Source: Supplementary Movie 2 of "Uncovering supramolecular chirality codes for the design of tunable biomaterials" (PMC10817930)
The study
The authors make short synthetic peptides derived from the core of amyloid-β 42, let them self-assemble in solution, and test how sequence, solvent and temperature affect the shape and handedness of the β-sheet assemblies. No cells are present in this movie.

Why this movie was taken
It follows, in real time, assemblies of one peptide, Fmoc-FFFF-PEG2, during heating. The sample was aged (assembled at room temperature, not previously heated) and forms a network. Green is Thioflavin-T, a dye that fluoresces when bound to amyloid-like β-sheet structures. Samples were in 10% HFIP with 20% glycerol, imaged by Airyscan confocal microscopy (458 nm excitation, 63x oil). Single panel, shown as a maximum intensity projection after image registration. The printed clock (min) and temperature start at 00:00 and 25.0 °C; the frame interval and heating rate are not stated. Scale bar 5 µm. The coloured emblem at lower left is a logo, not sample; the movie ends on black with only the logo.

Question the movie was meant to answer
What happens to the peptide network, in structure and extent, as the temperature is raised?

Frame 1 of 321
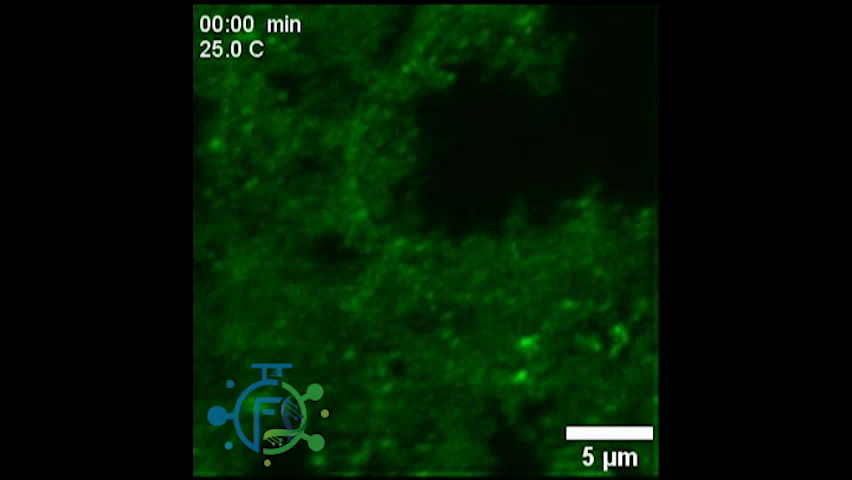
Fmoc-FFFF-PEG2 molecules have assembled here into a dense β-sheet network, built from a peptide with four phenylalanines, an aromatic Fmoc cap and a short, water-compatible PEG tail. In related peptides, backbone hydrogen bonds line the strands into sheets while phenylalanine and Fmoc groups pack together by stacking and hydrophobic contact; the PEG probably keeps the surfaces solvated, and HFIP, a strong hydrogen-bond donor and good peptide solvent, tunes how firmly they hold. Thioflavin-T lights up when β-sheet grooves stop its two halves from rotating, so it reports assembled peptide rather than free monomer.

At 25 °C, before heating, the aged network is extensive: a finely mottled mesh fills most of the field, and its individual fibrils are too fine or crowded to separate, especially in projection. Micrometre-sized bright foci and short curved pieces probably mark bundled or denser assemblies. The network borders a ragged region more than 10 µm across with almost no Thioflavin-T signal, so little assembled peptide lies there, although dissolved peptide could.

Heating will test whether these contacts melt, rearrange or persist. Because Thioflavin-T itself generally dims with warming, lost structure will be stronger evidence of disassembly than uniform dimming alone.

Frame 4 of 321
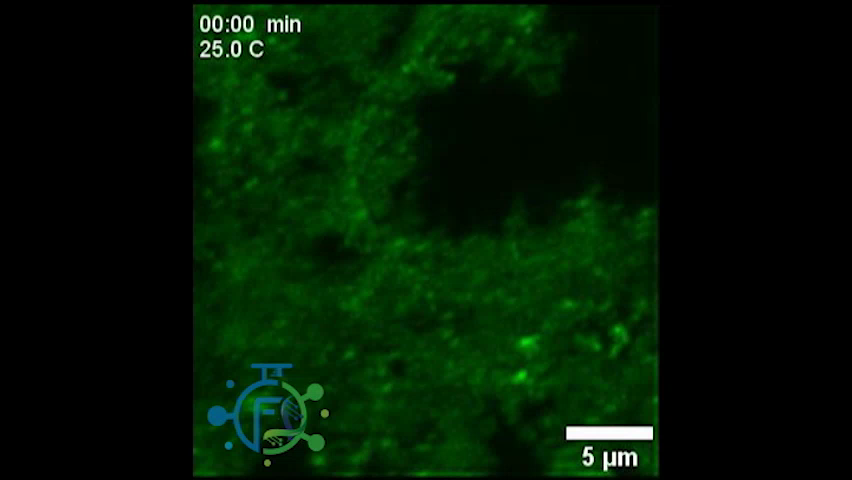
The peptide network shows no visible change: the same mesh, dense foci and ragged edge of the dye-poor region persist, with the clock still at 00:00 and the sample at 25.0 °C. Because no time has registered, these frames may simply repeat one acquisition, so they give a starting reference for the heating run but cannot yet show that the β-sheet assemblies are stable or that peptide has stopped exchanging between fibrils and solution.

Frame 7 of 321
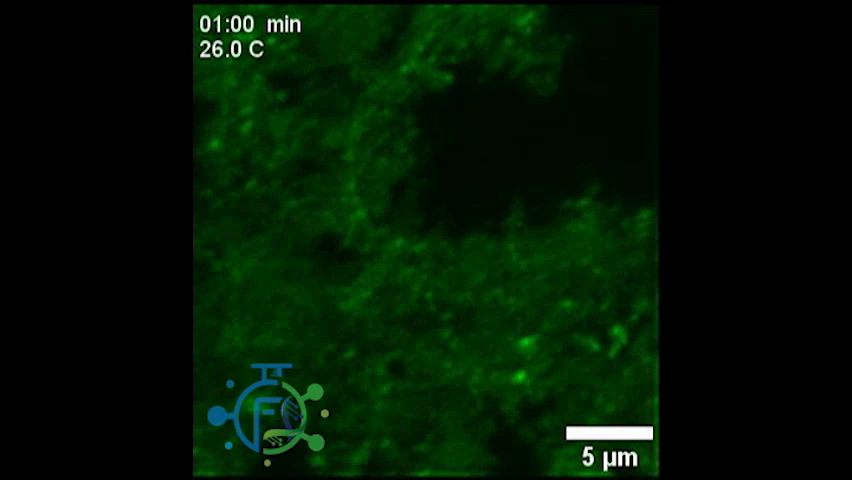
The peptide network keeps its architecture through the first degree of warming: at 1 min and 26.0 °C (about 1 °C per minute so far), the dense foci, the curved piece beside them, the small pores and the ragged border of the dye-poor region all stay in place. The contacts holding the assemblies together therefore survive this small step, and no front of dissolution is eating in from the edge, where fibrils are most exposed to solvent.

Thioflavin-T across the network is about a tenth weaker than at the start, with no new gaps. One degree should speed the dye's rotation only slightly, so a loss this large and even points more to bleaching, or to the light-driven dark state that strong illumination near this wavelength produces in fibril-bound dye [PMC5624930], than to warming or melting. A small focus change, dye release or some peptide leaving fibrils too fine to resolve cannot be excluded. The sample is genuinely being heated now, so this persistence, unlike that in the opening frames, is a first, brief test of stability.

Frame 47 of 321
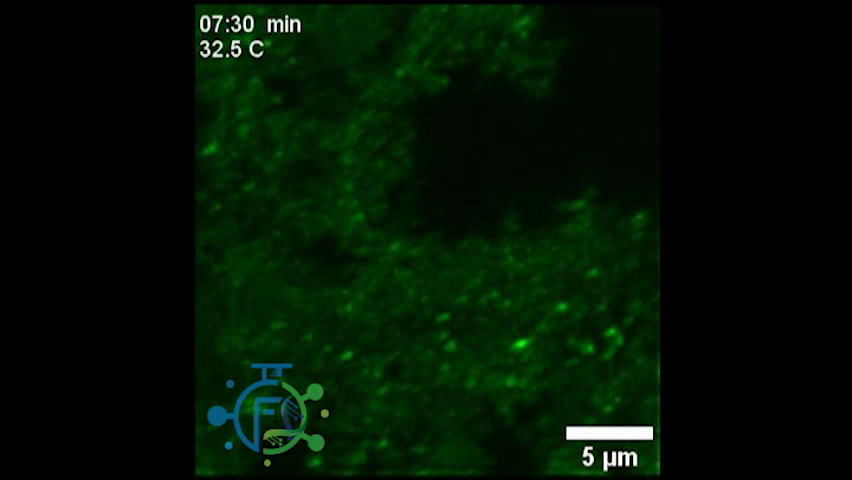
The network still holds its overall shape at 32.5 °C, but its Thioflavin-T signal is becoming uneven. The mesh falls to about three quarters of its starting brightness, mostly within the first 2.5 min, and levels off near 30-31 °C although warming continues steadily. Melting or faster dye rotation should keep pace with temperature, so a loss that stops looks more like scanning driving bound dye into a dark or bleached state, or a settling focus. From about 29 °C, small, compact foci stand out: the large focus near the hooked piece sharpens and brightens while its neighbour fades to a faint streak.

Dye loss alone cannot make foci brighten as the mesh weakens. One possibility is that thin fibrils with few stabilising contacts are loosening while denser bundles persist and take up freed dye or peptide, an early coarsening. However, thermal focus drift could also clear haze and bring some foci into view as others leave.

Mesh and ragged border shift together by about 0.3 µm with hardly any change in their spacing, so this is mainly drift. There is no wholesale melting by this temperature.

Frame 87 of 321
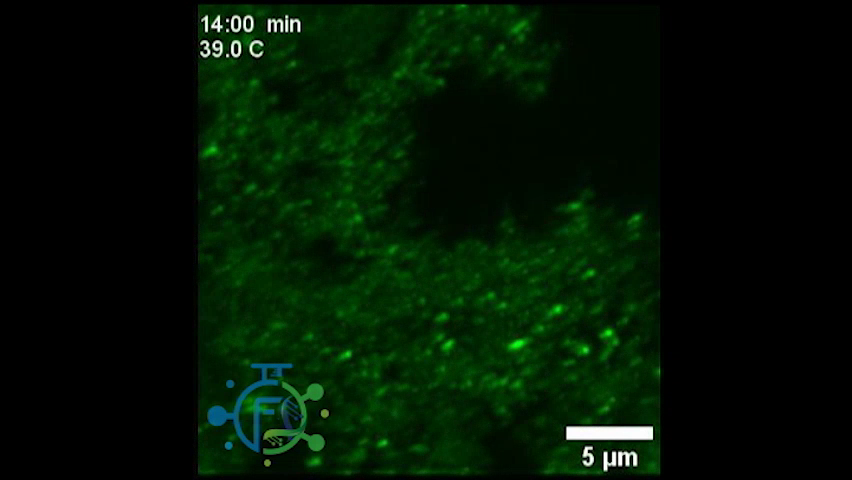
The peptide assemblies are still intact at 39.0 °C, and Thioflavin-T is rising both in the mesh, by about a seventh, and more strongly in discrete bundles. The foci near the hooked piece brighten and sharpen gradually, most clearly from about 36 °C. The hook's upper end tightens into a compact spot above a thinner tail, and parts of the mesh resolve into short streaks. The ragged border does not retreat. Assemblies across the network begin to draw together, but by only about 1%, too little to explain the brightening.

Warming alone should dim the dye, so the gain suggests more bound dye or tighter β-sheet packing. Heat could let strands rearrange into better-packed bundles, a form of annealing; in other Fmoc-peptide gels, annealing shifts the balance of hydrogen bonding and stacking [PMC9945136]. The foci become narrower rather than thicker, however, so sharper focus may contribute.

Many separate foci share one oblique elongation, which could be fibril alignment. Isolated assemblies of this peptide in a companion heating movie share no such direction, which argues against a fixed optical fault, but an aberration that develops with heating remains possible.

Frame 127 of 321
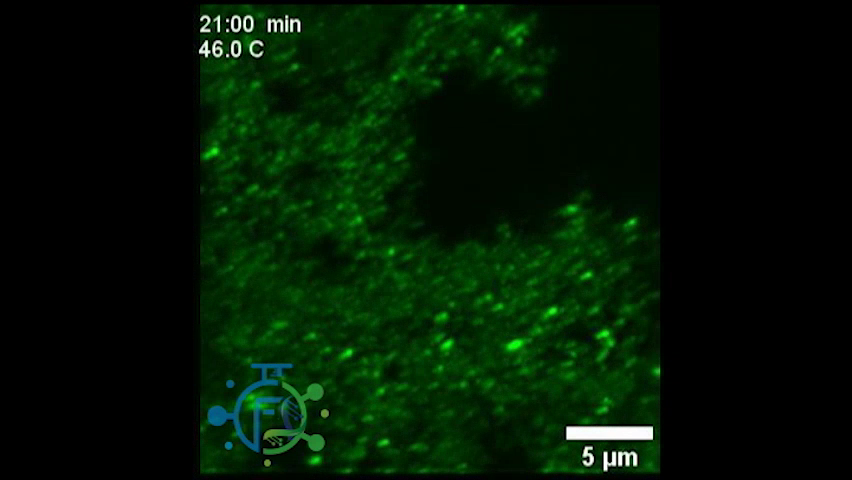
One dense assembly beside the hooked piece loses nearly all its Thioflavin-T signal between about 41 and 46 °C, while the network around it persists. The focus is compact and bright up to 41 °C, breaks into two dimmer parts by 42.5 °C, and then shrinks to faint traces over a dark gap. The hook, little more than a micrometre away, and the large neighbouring focus stay bright, so general dye dimming or bleaching cannot explain the loss. Heat may have undone that bundle's β-sheet contacts, releasing peptide and dye, or it may have moved out of the imaged depth; the movie cannot separate these. Denser bundles, then, do not always outlast the mesh.

Elsewhere the mesh brightens back to about its starting level and looks more streaked, and the ragged border does not retreat.

The network also draws together: its opposite sides approach by about 0.3 µm, leaving each patch about 6% smaller in area than at the start. The movement grows with distance across the mesh, as in a shrinking gel, whereas simple drift would carry everything the same way.

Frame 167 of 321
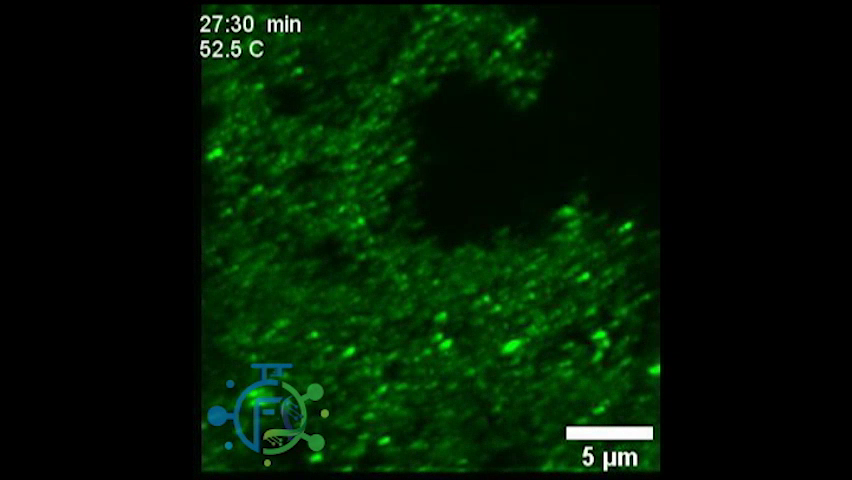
The peptide network survives to 52.5 °C and keeps contracting, while a second bright assembly is lost from it. The compact focus up and to the side of the large persistent one dims from about 46 °C, shrinks to a small spot by about 49 °C and then merges into the mesh. The large focus and the hook stay bright, so this is again a local loss. Either that bundle's β-sheet contacts gave way, releasing peptide and dye, or it moved out of the imaged depth.

Opposite sides of the network approach by a further 0.4 µm, so each patch is now about 9% smaller in area than at the start. Assemblies move inward farther than the image margin beside them, which neither drift correction nor rescaling of the picture would produce; the gel itself is probably shrinking.

The mesh gains roughly another tenth in Thioflavin-T signal despite the dimming expected from heat, so its β-sheet core is largely still assembled. Denser packing accounts for only about a third of that gain; the rest could reflect more dye binding or annealing, though focus could contribute. The ragged border does not retreat.

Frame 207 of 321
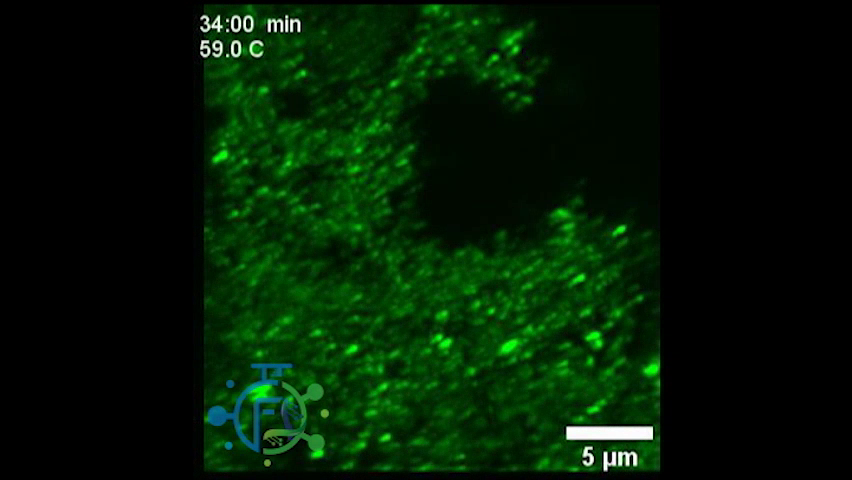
The network remains assembled and contracts further from 52.5 to 59.0 °C, while individual assemblies change. The hook loses its tail: by about 56 °C the tail has shrunk to a small remnant, while the upper spot and its side lobe stay bright and draw into a compact two-part body. Two small foci in the mesh nearby also fade, yet the large focus persists. Heat may be stripping peptide from a less tightly packed end of the hook, or that end may be tilting out of focus.

Opposite sides approach by another 0.5-0.6 µm and the dye-poor gap narrows with them, leaving each patch about 14% smaller in area than at the start. The fibres are probably pressing closer and expelling solvent, as other supramolecular gels do, including some Fmoc-dipeptide gels [PMC9299832]; evaporation could also shrink the gel.

Thioflavin-T in the mesh rises by about another eighth, and denser packing accounts for roughly half of that, so many β-sheet contacts remain and bound dye per piece of network may still be increasing. The ragged border does not erode.

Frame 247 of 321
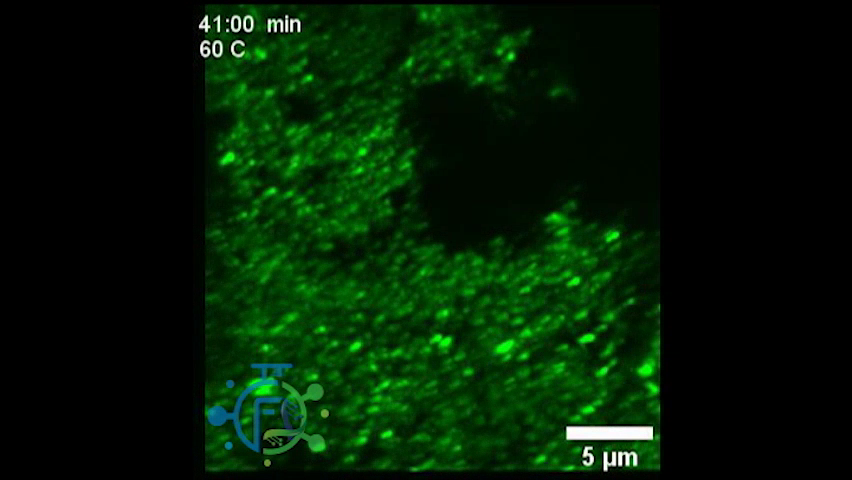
The peptide network survives 60 °C, reached at 35 min and then held, and continues to contract at constant temperature. Opposite sides approach by another 0.6 µm, slightly faster than during the ramp, leaving each patch about 20% smaller in area than at the start. The contraction therefore needs time as well as heat, as slow expulsion or evaporation of solvent from a gel would.

Individual assemblies keep changing too. The hook's side lobe thins and disappears by 41 min, leaving one compact, elongated body. From about 38 min, a focus roughly 2 µm away brightens. Slow peptide exchange or annealing could do this, but so could assemblies moving through the imaged depth.

At the ragged border, the tip of the upper projection fades while a faint, diffuse glow in the formerly dye-poor gap sharpens into a compact patch. Blur condensing into a sharp patch suggests a fragment rising or sinking into the imaged depth more than new assembly or simple dissolution.

Most of the mesh keeps or gains Thioflavin-T signal, so much of its β-sheet structure persists; denser packing now accounts for most of the gain.

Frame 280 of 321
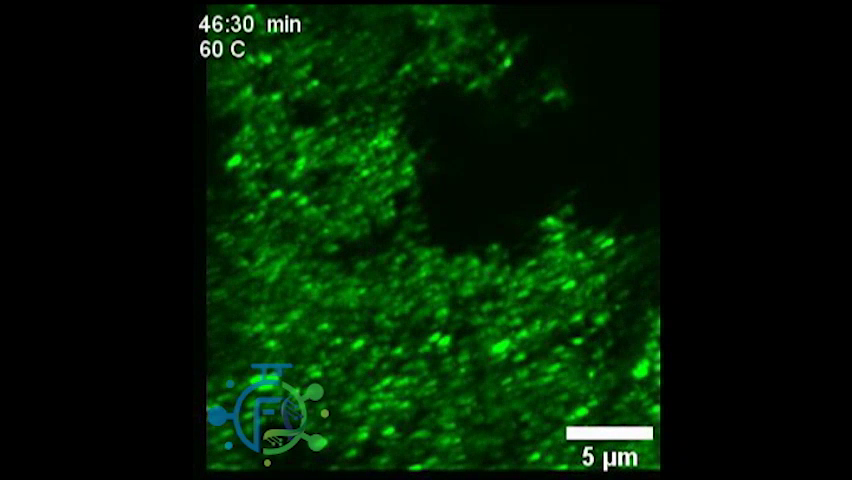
The network endures about 11 minutes at 60 °C, while its dye-rich assemblies keep turning over locally. From about 42:30 the compact, elongated body, probably the former hook, thins steadily to a small spot by 46:30, and a focus about 2 µm away fades with it as the surrounding mesh darkens. Peptide may be leaving these assemblies slowly, but several neighbours dimming together also fits part of the network tilting out of the imaged depth. The large focus persists, and Thioflavin-T rises in patches of mesh beside the dye-poor region and in the fragment within it, so this is neither general melting nor bleaching.

Opposite sides approach by another 0.6 µm, and new assemblies enter at a nearly fixed image margin, so each patch is now about a quarter smaller in area than at the start. The average rise in mesh brightness is no larger than this crowding would produce, so it no longer needs extra dye binding. Pure HFIP boils at 58 °C [PMC6222439], and solvent loss could help shrink an unsealed sample, but contraction was under way well below that temperature, so boiling is not required.

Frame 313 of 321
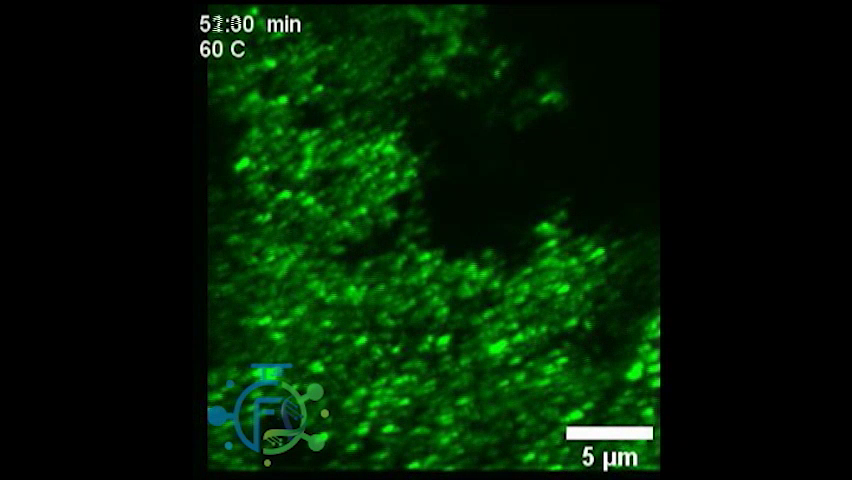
The peptide network stays assembled to about 52 min, roughly 17 minutes into the 60 °C hold, while contracting further and losing signal within one pocket. Beside the persistent large focus, a compact assembly and several smaller ones, probably including the last of the former hook, fade into a dark gap by about 49 min. A nearby focus thins to a sliver, and the gap then changes little. Peptide may be leaving weakly packed bundles there, but because neighbours vanish together, that part of the gel may instead be pulling out of the imaged depth.

Opposite sides approach by another 0.6-0.7 µm, leaving each patch about 30% smaller in area than at the start, yet this pocket opens. Uneven shrinkage of a connected gel could do both, drawing some regions together while stretching or tilting others.

The upper projection's bright tip dims again as the fragment beyond it persists. Thioflavin-T stays strong across most of the mesh, so 60 °C alters individual assemblies and compacts the gel without melting the β-sheet network in this time.

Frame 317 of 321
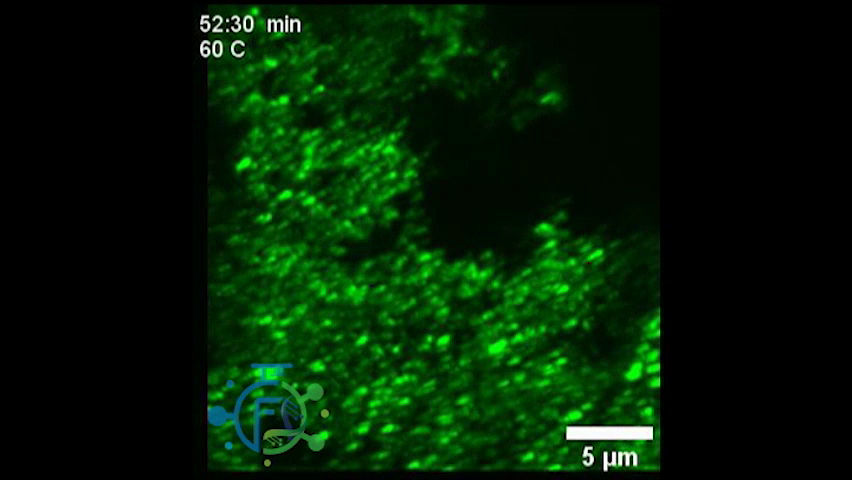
The peptide network barely changes over the last half-minute or so, to 52:30 at a steady 60 °C. The bright bundles, the recently opened dark pocket, the fragment in the dye-poor region and the ragged border all keep their outlines, and small differences in Thioflavin-T are no larger than frame-to-frame flicker. Whatever emptied the pocket is therefore not spreading quickly: neither a melting front nor a fast tear is moving through the mesh.

The two sides still creep together, by less than 0.1 µm, about the pace of the preceding minutes, so the gel has probably not finished contracting. Individual peptides could also still be exchanging between fibrils and solution, because balanced loss and gain would leave the dye signal unchanged. What the interval does show is that about 17 minutes at 60 °C leaves most of the β-sheet network assembled.

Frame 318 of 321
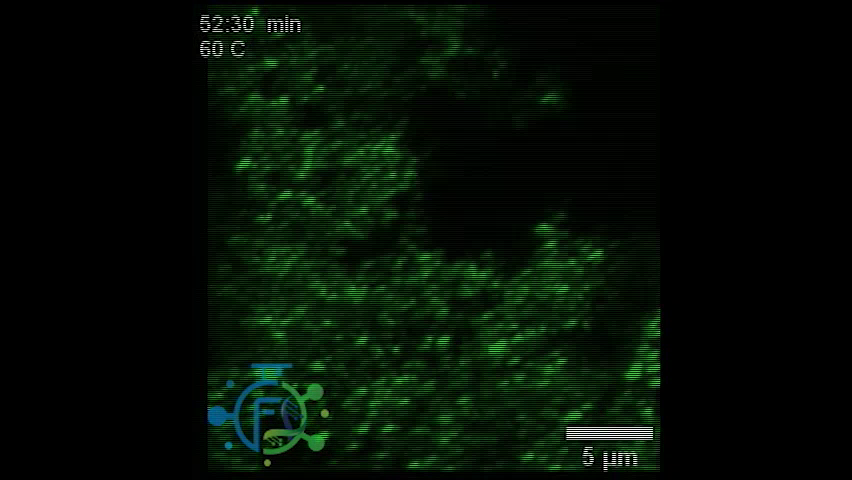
The peptide network does not change here: the clock still reads 52:30 at 60 °C, and the bundles, the dark pocket and the ragged border all keep their places. The sudden drop in Thioflavin-T signal is not β-sheets melting or dye being released, because the printed clock and scale bar break into the same dark lines, marking the edited fade to the closing logo.

The last usable view of the system is therefore an assembled, visibly contracted network after about 17 minutes at 60 °C, with losses confined to individual assemblies, one local pocket and the tip at the ragged border. Many of its β-sheet contacts probably withstand this temperature, but the movie ends without cooling or further heating, so it cannot show whether the contraction or the local losses would reverse, or at what temperature the rest would melt.

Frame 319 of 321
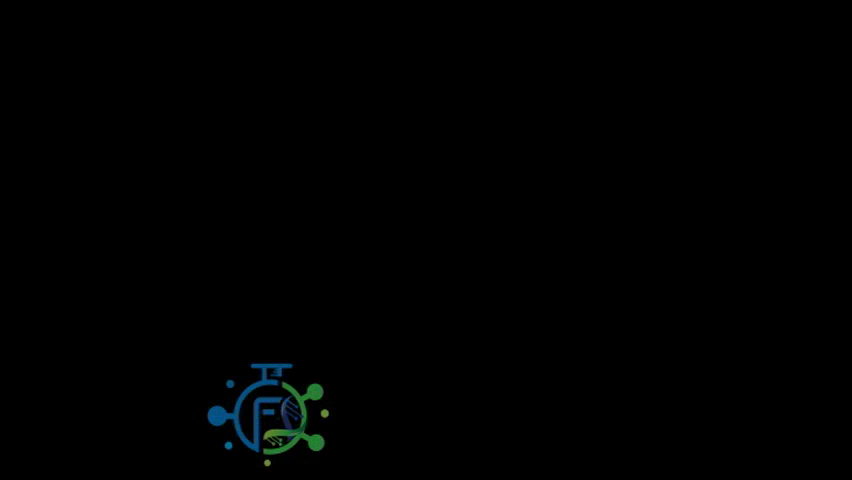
The peptide network is no longer being shown, so this frame says nothing new about it: the Thioflavin-T signal, the clock, the temperature and the scale bar all vanish together, leaving only the logo. Melting β-sheets would release dye and darken the mesh, but could not erase the printed labels, so this is the end of the recording and not disassembly.

The evidence therefore stops at 52:30 and 60 °C, with most of the aged Fmoc-FFFF-PEG2 network still assembled. Over the heating run, individual bundles and one pocket lost signal, through peptide release or movement out of the imaged depth, while the mesh as a whole kept its β-sheet signal and contracted in the image plane to about 70% of its starting area. The hydrogen bonds and aromatic packing that hold most of the network probably withstand this heating, though Thioflavin-T cannot show whether the fibrils' handedness or internal packing changed.

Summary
Fmoc-FFFF-PEG2 peptides probably assemble through backbone hydrogen bonds and aromatic packing into fibrils that form a β-sheet network, which Thioflavin-T reports. At 25 °C the aged network is a finely mottled mesh bordering a dye-poor region. The sample warms about 1 °C per minute. Thioflavin-T first falls by about a quarter, mostly in 2.5 min, and levels off near 30-31 °C. It then climbs back to its starting level by about 46 °C and to roughly 1.5 times that level by the end, while the mesh becomes grainier, with short, similarly oriented streaks. The network draws together throughout, visibly by 39 °C: a given patch loses about 6% of its area by 46 °C, 14% by 59 °C and 30% by 52:30, after 17 min at 60 °C. Individual assemblies fade meanwhile: one at 41-46 °C, another at 46-52 °C, the hook's tail by 56 °C. During the hold a fragment sharpens in the dye-poor gap and a dark pocket opens by about 49 min. Most of the network remains assembled when the recording ends.

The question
The network does not melt between 25 and 60 °C, nor during about 17 minutes at 60 °C: frames 1, 47, 207 and 313 show Thioflavin-T-positive mesh across most of the field. Instead it contracts and becomes denser, with local losses and a late change at the ragged border. The convergence grows with distance across the mesh and exceeds the movement of the image margins, so stage drift and registration do not explain it. The bright foci become narrower, not thicker, so fibril thickening is not shown, and focus may add to the sharpening. There is no unheated control, cooling step or complete melting, and fibril handedness is not visible. Frame 319 carries no sample information.

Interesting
1. The network contracts, about half of it during the ramp and half at constant 60 °C: it shortens by about 23% along one direction and 11% across it. I am fairly confident of the contraction, unsure of its cause. Solvent expulsion, known in other supramolecular gels [PMC9299832], or HFIP evaporation could do it. Sealed samples with embedded beads and unregistered z-stacks would tell.

2. Thioflavin-T rises although warm dye normally dims. Crowding can account for essentially all the gain after about 59 °C, but not for most of that between 32 and 52 °C, where annealing, new dye sites, recovery from bleaching or sharper focus may act. The projection and unknown display scaling limit this. A temperature-insensitive covalent label, plus infrared spectroscopy or X-ray scattering, would test it.

3. Neighbouring assemblies differ in fate: some fade while the large focus persists, and brightness does not predict survival. I am confident of the different signals, not of disassembly. Three-dimensional tracking could separate melting from movement, and cooling could test re-formation.

4. Foci elongate in one shared direction early, when the network has lost only a few percent of its area, and nearly along the direction of greatest shortening, so passive turning by contraction is unlikely. Isolated assemblies in the companion movie share no such direction. Alignment is possible, a heat-dependent aberration too; imaging with the sample rotated would decide.

